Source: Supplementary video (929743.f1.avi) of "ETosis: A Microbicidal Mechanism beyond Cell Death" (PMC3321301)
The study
The article reviews how neutrophils and other immune cells can release extracellular traps, which are lattices of DNA carrying histones and granule and cytoplasmic proteins, and how this relates to protozoa, fungi and viruses. The authors' own work concerns neutrophils and the parasite Leishmania.

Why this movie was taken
To follow live human neutrophils together with stationary-phase Leishmania amazonensis promastigotes (the flagellated form), mixed at 1 neutrophil to 5 parasites. It is a single panel: a differential interference contrast image (grey) merged with green fluorescence from Sytox green, a DNA dye used here to stain extracellular traps. It was taken on an epifluorescence microscope with focus correction. The recording covers 2 h 55 min; no clock is printed, and the delay between mixing and the first frame is not stated. The white arrow was added by the authors to point out a promastigote. Scale bar 5 µm.

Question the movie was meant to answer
How do neutrophils and promastigotes behave together over time, and does the green DNA signal change, where and when?

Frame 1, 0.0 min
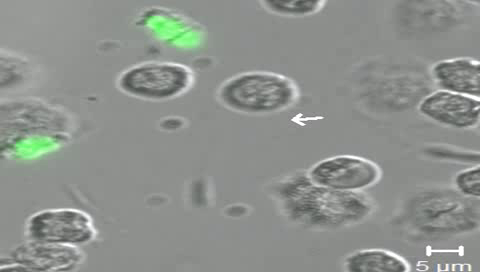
Human neutrophils, short-lived phagocytes packed with granules and carrying a lobed nucleus, are sharing a dish with Leishmania promastigotes, the flagellated form that the sand fly delivers into skin. Neutrophils normally crawl, engulf microbes and discharge granules. In other work they can also decondense their chromatin and expel it as extracellular traps, whose histones can damage Leishmania. Sytox green is excluded by intact membranes, so it reports DNA exposed either by release or by a leaky, dying cell; its shape and spread must help tell these apart.

At the start most neutrophils are intact: compact, granular, about 10 µm long and Sytox-negative. Others are flattened with ruffled or blurred margins, probably adhering and spreading, though some lie out of focus. Two sites already have accessible DNA, one filling much of a shrunken-looking cell and one at the edge of a spread cell. Both signals are compact, without strands or a cloud, so they fit permeabilised nuclei at least as well as traps, and they may predate parasite contact. Slender rods between the cells are probably promastigotes; the small ovals could be platelets or parasites seen end-on. No clear parasite is visible at the arrow tip, and no uptake is evident yet.

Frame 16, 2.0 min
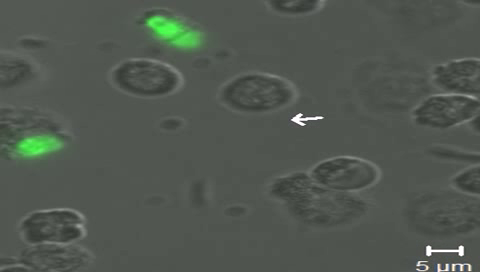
Intact neutrophils are actively changing shape and creeping, while no new DNA becomes exposed. The compact neutrophil just below the shrunken Sytox-positive cell pushes out a blurred lobe on the side away from its compact neighbour. The lobe is largest near 1 min, and the cell then rounds up again about 1 µm toward that side. This fits actin-driven protrusion followed by contraction of the rear, and only a living cell could do it. One of the paired neutrophils on the opposite side also reshapes and shifts, and another neutrophil has left the field at its lower border. No parasite is seen to guide these movements, so they may be spontaneous.

Both Sytox signals stay compact, with no strands or halo, which further favours permeabilised nuclei over spreading traps. The overall darkening is a display change, so it says nothing about DNA release.

The thin rod near the lower neutrophil pair has gone, probably a promastigote that swam off or left focus. The other two rods barely move, and no uptake is visible.

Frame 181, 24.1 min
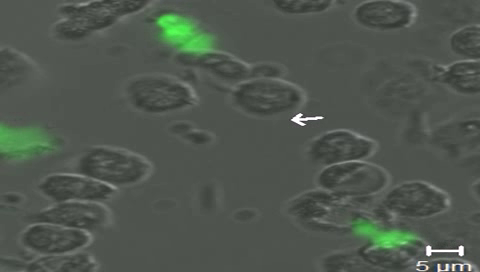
The DNA beside the spread neutrophil is now decondensing and spreading: its compact Sytox signal widens and dims steadily from about 5 min, while the granular cell body around it disappears. This weakens my earlier reading of a merely permeabilised nucleus. It fits trap-like chromatin release, although passive swelling after lysis remains possible. The other original Sytox-positive nucleus widens much more slowly, its area growing by about 30%.

Near the lower neutrophil pair, the spread cell rounds up around a pale centre by about 20 min. DNA appears in a granular body at its lower border at about 22 min, and a second lobe reaches into the cell by 23-24 min as the pale centre and outline collapse. The cell has probably ruptured, perhaps beside another dying cell that supplied the first lobe.

Meanwhile intact neutrophils arrive and gather in clusters. One elongated cell creeps about 18 µm, passing beneath the upper Sytox-positive nucleus. Signals from dying cells could attract them, as in neutrophil swarming elsewhere, but chance settling is also possible.

Probable promastigotes keep passing through: one with a long, wavy flagellum crosses near the arrow at about 3-4 min, others around 9 min, and no uptake is evident.

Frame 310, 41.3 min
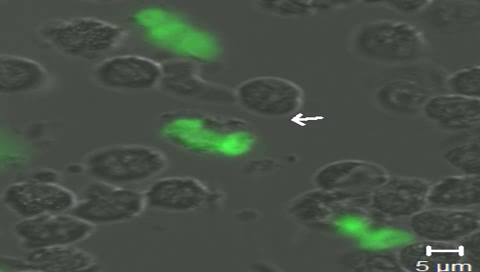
Chromatin is now visibly decondensing in the upper nucleus too. Its slow early widening speeds up from about 28-30 min: its two bright lobes merge into a broader, dimmer mass, lengthening from roughly 10 to 14 µm. My earlier contrast between this nucleus and the spreading one therefore reflects timing more than kind. Loss of histone-DNA packing would explain it, whether through trap formation or post-lysis swelling.

A third cell with exposed DNA appears centrally at about 27 min. The site is empty at 26.5 min and holds a full-sized, bright corpse by 27.3 min, so it almost certainly settled already permeable. Its DNA first sits within a granular body, with one compact lobe at the edge, then stretches to about 13 µm after 35 min. The lower patch persists; the side patch fades as its DNA disperses, bleaches or drifts out.

Intact neutrophils keep crawling. Some touch the upper DNA and move on, and one comes to overlap the edge of the lower DNA near 38 min. A thin, flagellate-like body lies with one end at the upper DNA from about 28 to 32 min, then is lost from view; other slender, probable promastigotes pass briefly, and none is clearly trapped.

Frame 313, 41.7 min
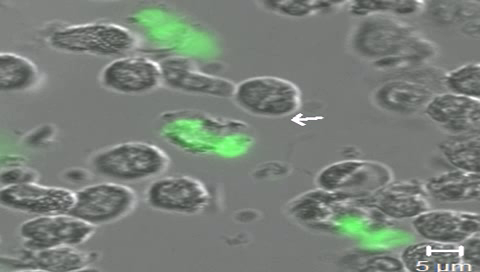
Live neutrophils keep crawling while the exposed DNA holds its shape. The granular neutrophil beside the upper DNA has become more elongated and shifted about 1-2 µm toward it, and the cell touching the neutrophil near the arrow is now a smoother elongated body. These changes fit actin-driven crawling within about half a minute, but brightness and focus jump at the same moment, so part of the new shape is probably optical.

The three main Sytox patches keep their outlines. Their paler look comes with the brighter background, so chromatin spreading is slow compared with crawling. Granular remnants still border the central DNA, as if it remains attached to its dead cell.

Above the lower DNA, one neutrophil has its granular contents to one side of a clear compartment, perhaps a vacuole or pre-lytic swelling. It remains Sytox-negative, so its membrane is probably intact.

A short rod near the faded side patch, possibly a promastigote, was already a faint shadow and has mainly come into focus. No capture or uptake is evident.

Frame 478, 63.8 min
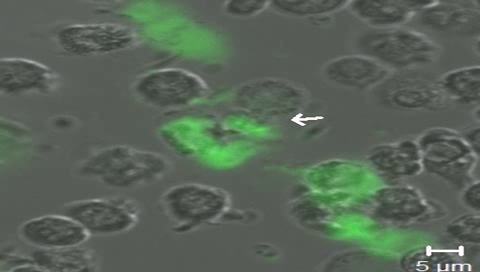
Two neutrophils that had excluded Sytox rupture within about a minute of each other, the strongest evidence so far for trap release. The neutrophil beside the arrow first rounds and enlarges slightly, from about 9 to 11 µm, while its coarse texture evens out, resembling the nuclear delobulation that precedes traps elsewhere (PMC6138659). It is intact at 61.4 min and a pale granular ghost by 61.8 min, with DNA along its lower border and a thin strand toward the next neutrophil; some may come from the central DNA, which changes shape at the same time.

The cell with the clear compartment fills with exposed DNA from about 62.2 min and later extends a strand of about 6 µm. Pre-lytic swelling now seems likelier than a simple vacuole. Slow preparation followed by abrupt rupture fits lytic NETosis, but necrosis with chromatin spillage remains possible.

A slender body with a flagellum-like tail sits with one end at the lower edge of the upper DNA, clearly from about 48 min (probably from 43 min). It swings through widely different angles without leaving, so it is probably a promastigote held by one end. Elsewhere a crawling neutrophil meets an upright rod that had stood nearly still since the start; from about 53 min the rod tilts, and rod-like bodies then move with the cell. Neither triggering nor uptake is established.

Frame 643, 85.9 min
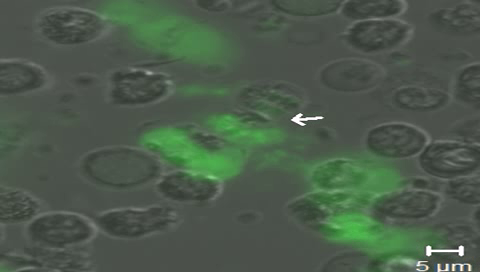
Released chromatin keeps loosening, and some of it now bridges neighbouring dead cells. The upper DNA lengthens from about 16 to 20 µm and dims, the central DNA spreads about 3 µm to one side, and from about 71 min faint, ragged DNA occupies the gap toward the lower patch. This looks more trap-like than a swollen nucleus, though drift after lysis is possible.

Two more neutrophils enter a swollen, pale state. The irregular cell beside the central DNA rounds up at 67-68 min and is a smooth disc by about 71 min; another, beyond the ghost, loses its visible inner structure by 77-79 min. Both still hold back almost all Sytox at 86 min. They have probably lost their nuclear lobes with the membrane intact; a pre-lytic state is my guess.

The neutrophil carrying rods keeps at least one until about 69 min, after which none is visible on it; release, defocus and uptake look alike. It then crawls to the central DNA and touches it from about 78 min.

Two slender, probable promastigotes linger. The one at the upper DNA keeps one end there while turning. Another lies between the ghost and central DNA, at the arrow tip, from about 75 min and pivots over the next minutes. Both now look like capture candidates, although self-attachment would look the same.

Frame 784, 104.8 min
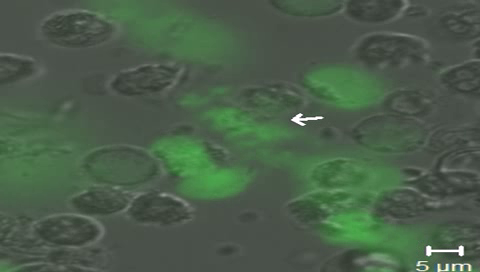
A swollen, pale neutrophil above the arrow ruptures at about 104.4 min. It had excluded Sytox as a smooth disc since about 78 min and still does at 104.0 min, then fills with an 11 µm oval of exposed DNA within a minute. This supports the pale disc as a pre-lytic state: slow preparation, then sudden membrane failure. A granular neutrophil just below it gives way to a similar disc by about 89-92 min, and this is faintly Sytox-positive by the end, perhaps an early leak. The disc beside the central DNA still shows no clear rupture; its faint signal matches the haze around it.

That haze is a broad, streaky DNA cloud spreading in from the left edge from about 92 min. It looks trap-like, but its source lies out of view. The central DNA rounds into two lobes.

The neutrophil at the central DNA pulls away by about 92 min, so contact was reversible. The promastigote-like rod at the upper DNA stays until about 94-96 min, then bridges the DNA and a neutrophil, which covers its place by 97 min; a rod is again visible at that cell's edge by 103-105 min, so uptake is not shown. The body under the ghost stays at the arrow tip until about 104 min, roughly half an hour, supporting retention there.

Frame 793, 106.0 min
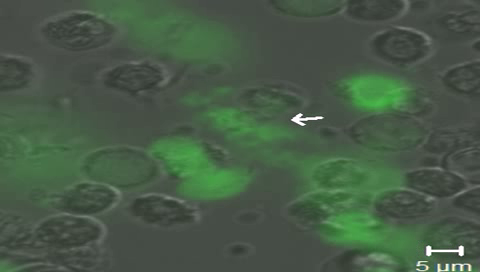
The chromatin of the newly ruptured neutrophil is still mobile: within about a minute the whole mass shifts some 4-5 µm away from the arrow, up against a small granular body. It becomes slightly smaller and brighter instead of fanning out, and granular debris travels along its trailing edge, so DNA and cell remnants probably remain joined as one loosely anchored corpse. Passive drift or tumbling after lost adhesion seems likeliest, though a push from unseen neighbours is possible. The brightening could mean more Sytox reaching the DNA, or a change of focus or orientation. The older DNA patches hardly move, which argues against bulk flow.

The swollen disc below has neither ruptured nor clearly brightened, so my suggested early leak remains unproven; the disc beside the central DNA is also unchanged.

Intact neutrophils remain motile: the ragged one above the moving DNA rounds up, and the touching lower pair separates. The short rod, possibly a promastigote, near the left-hand DNA cloud fades from view, so capture there is not shown.

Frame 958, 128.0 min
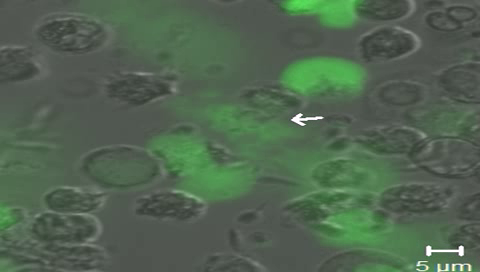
Neutrophils in the swollen, pale state keep rupturing. The disc at the upper border, only faintly Sytox-positive at 106 min, exposes DNA from about 107-108 min, which brightens until about 112 min. The disc below the moving DNA loses its outline between 114 and 117 min, leaving a faint granular DNA patch there. This makes my early-leak guess likelier, though drift out of focus could contribute. The disc beside the central DNA still keeps its outline, so the waiting time before lysis varies. Another exposed-DNA patch shows at the left edge by about 120 min.

The mobile corpse reverses course, moving some 8 µm back toward the arrow and coming to lie above it by about 125 min. It turns as a unit, its granular debris passing from one side of the DNA around to the opposite side, which supports passive tumbling. Its compact, bright chromatin loosens from about 115-118 min into a dimmer dome about 12 µm wide. The upper DNA and left-hand cloud fade, by dispersal or bleaching.

Slender bodies, probably promastigotes, appear within the left-hand DNA cloud from about 119 min and behind the arrow from about 120 min. One beside the central DNA holds its place and angle from about 126 min, whereas others keep moving, so capture remains unproven.

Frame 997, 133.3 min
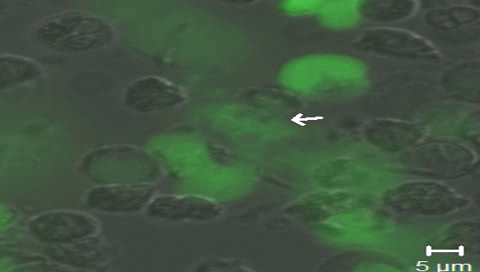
Live neutrophils keep crawling among the dead cells, with no new rupture. The most directed mover leaves the left-hand cluster, covers about 6-7 µm and by 133 min lies tucked beneath the swollen disc beside the central DNA, end to end with another neutrophil that lengthens. It could be following signals from dying cells, but a short approach cannot show that. The neutrophil above the dome-shaped chromatin rounds, then stretches into a roughly 12 µm spindle by 133 min, fitting actin-driven repolarisation.

The neutrophil behind the arrow comes closest to the small bodies there at about 130 min, then backs away 3-4 µm by 132 min. Those bodies remain, blurred, so this brief approach shows no uptake.

Exposed DNA largely holds its outline, and the disc, touched by a live neighbour, still has its border. One slender, probable promastigote stays beside the central DNA with only a slight turn, making it a further capture candidate; those below it disappear, by swimming or focus loss.

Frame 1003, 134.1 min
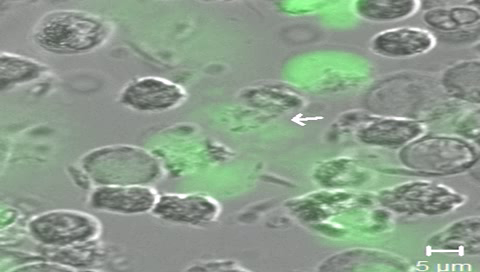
Living neutrophils are still reshaping while the exposed DNA stays with its corpses. The spindle-shaped neutrophil above the dome of chromatin shortens from about 12 to 9 µm and becomes a smooth oval, consistent with protrusions being pulled back in. The change coincides with a jump in focus and brightness, which may exaggerate it.

No new rupture is evident. The sharper view shows granular remnants across the central and lower DNA, so much of that chromatin probably remains tied to cell debris. The disc beside the central DNA keeps its border, and its weak Sytox signal is largely confined within it, above that of the medium outside. That makes slight dye entry likelier than the haze I suggested earlier.

The slender, probable promastigote beside the central DNA holds its position and angle, strengthening it as a capture candidate, though resting remains possible. Other slender bodies near the DNA have mainly come into focus; their appearance does not show arrival, and no uptake is evident.

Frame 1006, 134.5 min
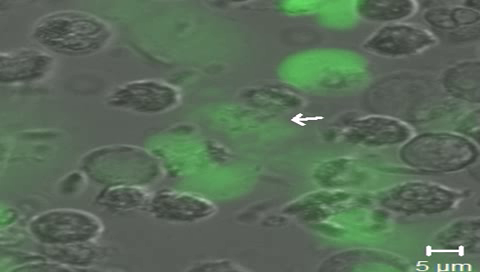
Living neutrophils repolarise within about half a minute, while the dead cells and their DNA stay nearly fixed. The neutrophil above the disc pushes out a narrow granular lobe away from the central DNA. Beneath the disc, the left member of the end-to-end pair shortens from about 9 to 7 µm as its partner tapers. The oval neutrophil above the dome regains pointed ends, so its rounding was brief. Actin protrusion and contraction would explain this, but brightness and focus change again, so part of the reshaping may be optical.

The neutrophil behind the arrow moves about 2 µm toward the small bodies and now abuts or overlaps them; uptake cannot be distinguished from overlap.

The disc keeps its border and weak internal Sytox signal, so it has not ruptured. The slender, probable promastigote beside the central DNA blurs but keeps its place and angle, so its dimming is probably defocus, and this frame neither supports nor weakens capture.

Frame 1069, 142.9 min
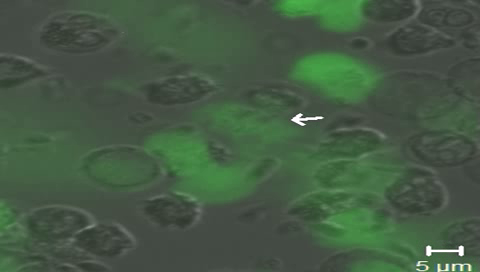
Living neutrophils now rearrange their contacts, and none clearly ruptures. The left member of the pair beneath the disc leaves its partner from about 138 min and crawls roughly 6-7 µm to abut the neutrophil at the lower left. The disc it leaves keeps its border and weak Sytox signal. The neutrophil above the disc creeps about 5 µm, opposite to its earlier granular lobe, so that lobe was not a lasting front.

Behind the arrow, the neutrophil draws back by 137 min, leaving two small bodies outside: its earlier overlap was not uptake of them. It then slides onto the DNA haze, where its greenish tint could be overlap or early leak.

The dome-shaped corpse tilts between about 138 and 140 min and its granular debris shifts sideways, fitting further tumbling, though some chromatin may be spreading through the debris. The slender, probable promastigote beside the central DNA keeps its place and angle until about 137 min, some 11 min in all, then is gone by 138-139 min. If it was held, the hold was reversible. A slender body at a different angle appears near the spot by about 142 min, either the same parasite or another.

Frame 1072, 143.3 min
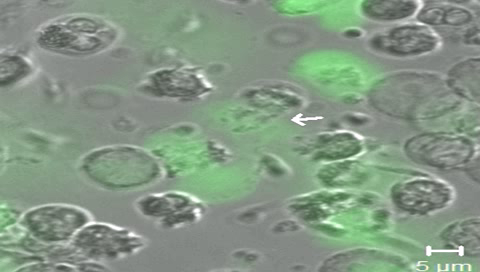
Living neutrophils retract and reshape within about half a minute, while the exposed DNA stays put. The neutrophil behind the arrow pulls in its far end by 2-3 µm and keeps a crisp border. Its tint is no stronger than the haze around it, so overlap now seems likelier than the early leak I suggested. The neutrophil at the left edge also withdraws its pointed front, and the one at the upper right rounds up and shifts about 2 µm; actomyosin contraction would explain both, although a jump in focus may exaggerate the shape changes.

The slender, probable promastigote newly seen beside the central DNA now lies at a steep angle to its orientation moments ago and about 2 µm away. If it is the same parasite, it is not rigidly held, though it could pivot on a tether.

A thin process about 9 µm long comes into focus near the neutrophil at the lower right. It could be a flagellate, a membrane tether or a trap strand. The dome and central DNA carry granular remnants, and the disc remains unruptured.

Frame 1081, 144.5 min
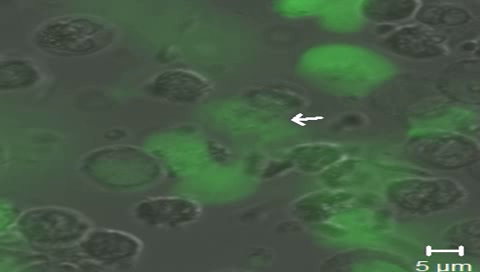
A swollen, pale cell beyond the dome-shaped chromatin probably ruptures or shifts at about 144.5 min. Its weakly Sytox-positive patch is still faint at 144.0 min, then becomes a much brighter band about 10 µm long against the neutrophil below, while the adjoining disc outlines almost vanish. Brightness hardly changes between those two times, so display cannot explain the band. Sudden membrane failure exposing already loosened chromatin fits the earlier ruptures, though an already permeable corpse may have moved into view.

The neutrophil behind the arrow crawls about 3 µm toward the slender, probable promastigote beside the central DNA. A thin process leads at 144.0 min, and by 144.5 min a dark wedge joins the cell to the spot, with a separate upright body just beyond it. The wedge is probably the cell's leading process and the upright body the parasite, turned by the contact or by its own movement. This could be a first touch; uptake is not shown. The disc beside the central DNA stays intact.

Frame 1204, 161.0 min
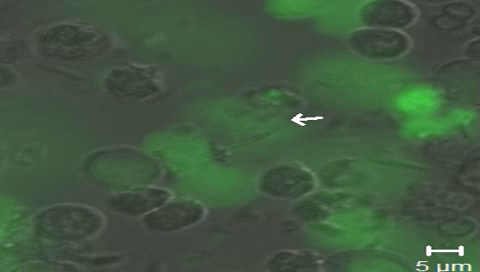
A granular cell beyond the dome-shaped chromatin gains Sytox gradually, so my reading of one sudden rupture at 144.5 min was too simple. The bright band is followed by signal in the adjoining granular body from about 147-150 min, which keeps strengthening to 161 min. The DNA remains two compact lobes, fitting a permeabilised nucleus, or one before decondensation, better than a spread trap. Meanwhile the dome goes on widening and dimming into diffuse haze; its chromatin is probably unpacking and dispersing, though bleaching or defocus may add. A small Sytox-positive body about 2 µm wide arrives at the ghost beside the arrow from outside at about 151 min and stays there. DNA at the left edge also brightens.

The neutrophil covers the upright body near the central DNA by about 145-147 min, then backs off about 3 µm by 155 min. As it withdraws, a slender body appears at its edge from about 152 min and lies free between it and the ghost by 154-155 min, so the cell probably did not engulf it. By 156 min a slender body runs from the debris beside the central DNA to the arrow tip and stays in the haze; it is probably the same promastigote, although a chromatin fibre is possible.

Below the still-unruptured disc, a neutrophil apparently leaves the lower-left cluster and rejoins its former neighbour, so these contacts are reversible.

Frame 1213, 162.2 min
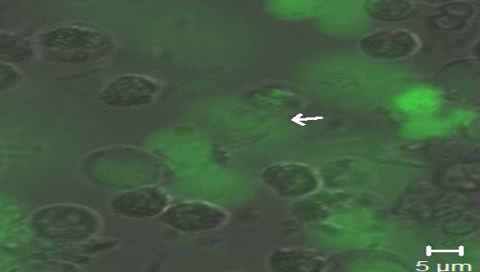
Living neutrophils keep remodelling their shape and contacts, while the exposed DNA stays with its dead cells and no new rupture appears. Beneath the swollen disc, the right-hand member of the pair stretches from about 9 to 13 µm by 161.4 min, then shortens to 10 µm, having moved about 3 µm away from the disc while still touching its partner. Protrusion followed by contraction at the rear would explain this, although a brief focus and brightness jump may exaggerate the stretch. The upper-right pair also separates, and the neutrophil above the disc shows ruffles that soon smooth out.

The slender, curved body at the arrow tip, about 9 µm long, sharpens briefly and runs from granular debris beside the central DNA through the haze. It has barely moved since 156 min, so a promastigote held or resting in released DNA seems likelier than unfocused fibres, but binding is unproven. Another thin process, near the left-edge neutrophils, changes angle; it could be a parasite or a membrane tether. The disc stays intact.

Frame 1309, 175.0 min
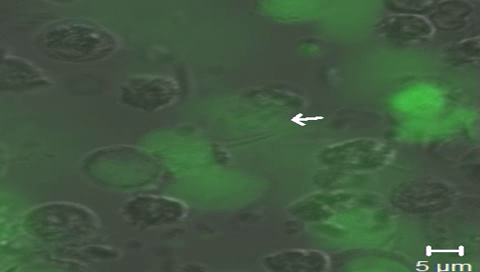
A small Sytox-positive body leaves the ghost beside the arrow by about 164 min and moves roughly 7-8 µm away by 175 min, so it only visited that ghost and was never chromatin fixed there. It could be a loose DNA fragment or a permeabilised parasite carried by drift or by a cell.

The slender, probable promastigote at the arrow tip keeps its place and angle for about 19 min in all while its surroundings rearrange. This adds to the earlier, longer stays beside the upper DNA and under the ghost as evidence for retention in released DNA, though resting without binding remains possible. Another, about 8 µm long, meets the neutrophil above the disc end-on at about 169 min, swings clear of it by 172-173 min and touches it again at 174-175 min; it stays outside.

Live neutrophils still crawl: one between the central and lower DNA lengthens and covers about 8 µm after 171 min, passing over a pale ghost, and the right-hand partner below the disc leaves the field.

The dome's haze thins, and the bright lobes blur slightly, fitting slow dispersal. The disc ends unruptured, over 100 min after it swelled, so pre-lytic swelling need not lead promptly to release.

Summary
Neutrophils are mobile phagocytes that, in other work, can also decondense their chromatin and expel it as traps; those induced by L. amazonensis hold and kill promastigotes (PMC4682131). Here two cells already had compact, Sytox-accessible DNA at 0 min. That chromatin loosened from about 5 min in one cell and slowly, then faster from about 28-30 min, in the other. More DNA appeared in the lower group at 22-24 min, and an already permeable cell settled at about 27 min. Neutrophils that had excluded Sytox then broke down one by one: two at about 62 min, one at 104.4 min, and others at about 107-108 and probably 114-117 min. Each well-seen rupture took a minute or less, and several cells first became smooth, pale and swollen, probably through loss of nuclear lobes while the membrane still held. From 144 min another cell gained Sytox more gradually. Exposed DNA widened and dimmed over tens of minutes, often still joined to granular remnants, and by about 71-92 min it bridged dead cells and formed haze. Living neutrophils kept crawling, clustering and separating throughout. Promastigotes passed through, and a few stayed by released DNA for 10-50 min.

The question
The movie answers this partly. The DNA signal clearly changes: it is confined to two cells at 0 min, lies in ruptured cells with short strands at 63.8 min, and is widespread and diffuse by 128-175 min. It rises at individual neutrophils, then spreads and fades around them. This fits lytic trap release, but Sytox alone cannot exclude necrosis with chromatin spillage. Probable promastigotes met both neutrophils and released DNA. Rods moved with one neutrophil from about 53 to 69 min, and other contacts were brief; uptake was never shown. One slender body pivoted with one end at the upper DNA from about 48 to 96 min; others stayed under the ghost at 75-104 min and at the arrow tip at 156-175 min. These suggest retention. Without a parasite-free control, the movie cannot show that parasites triggered release.

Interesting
1. Swelling did not always lead promptly to rupture. The disc beside the central DNA rounded at 67-68 min and kept its border and weak internal Sytox signal to 175 min, while similar cells burst. It may be stalled before lysis or only slightly leaky; in stimulated human neutrophils elsewhere, larger cells rupture later (PMC6138659). I am confident of the persistence, not the cause. Test: image nuclear envelope, membrane and calcium markers, with PAD4, elastase or gasdermin D inhibitors.

2. Much chromatin stayed with cell remnants; one corpse tumbled with its DNA at 105-128 min. Attached DNA could keep antimicrobial proteins local. I am moderately sure of the attachment. Test: label histones, elastase and membrane, then apply gentle flow or DNase.

3. A slender, probable promastigote changed angle repeatedly for some 48 min while one end stayed at the upper DNA. It behaved like a parasite held by one end, but it might have attached itself to cell debris or glass. I am fairly sure of the pivoting, not of what held it. Test: use fluorescent parasites with a death dye, and add DNase to see whether they swim free.

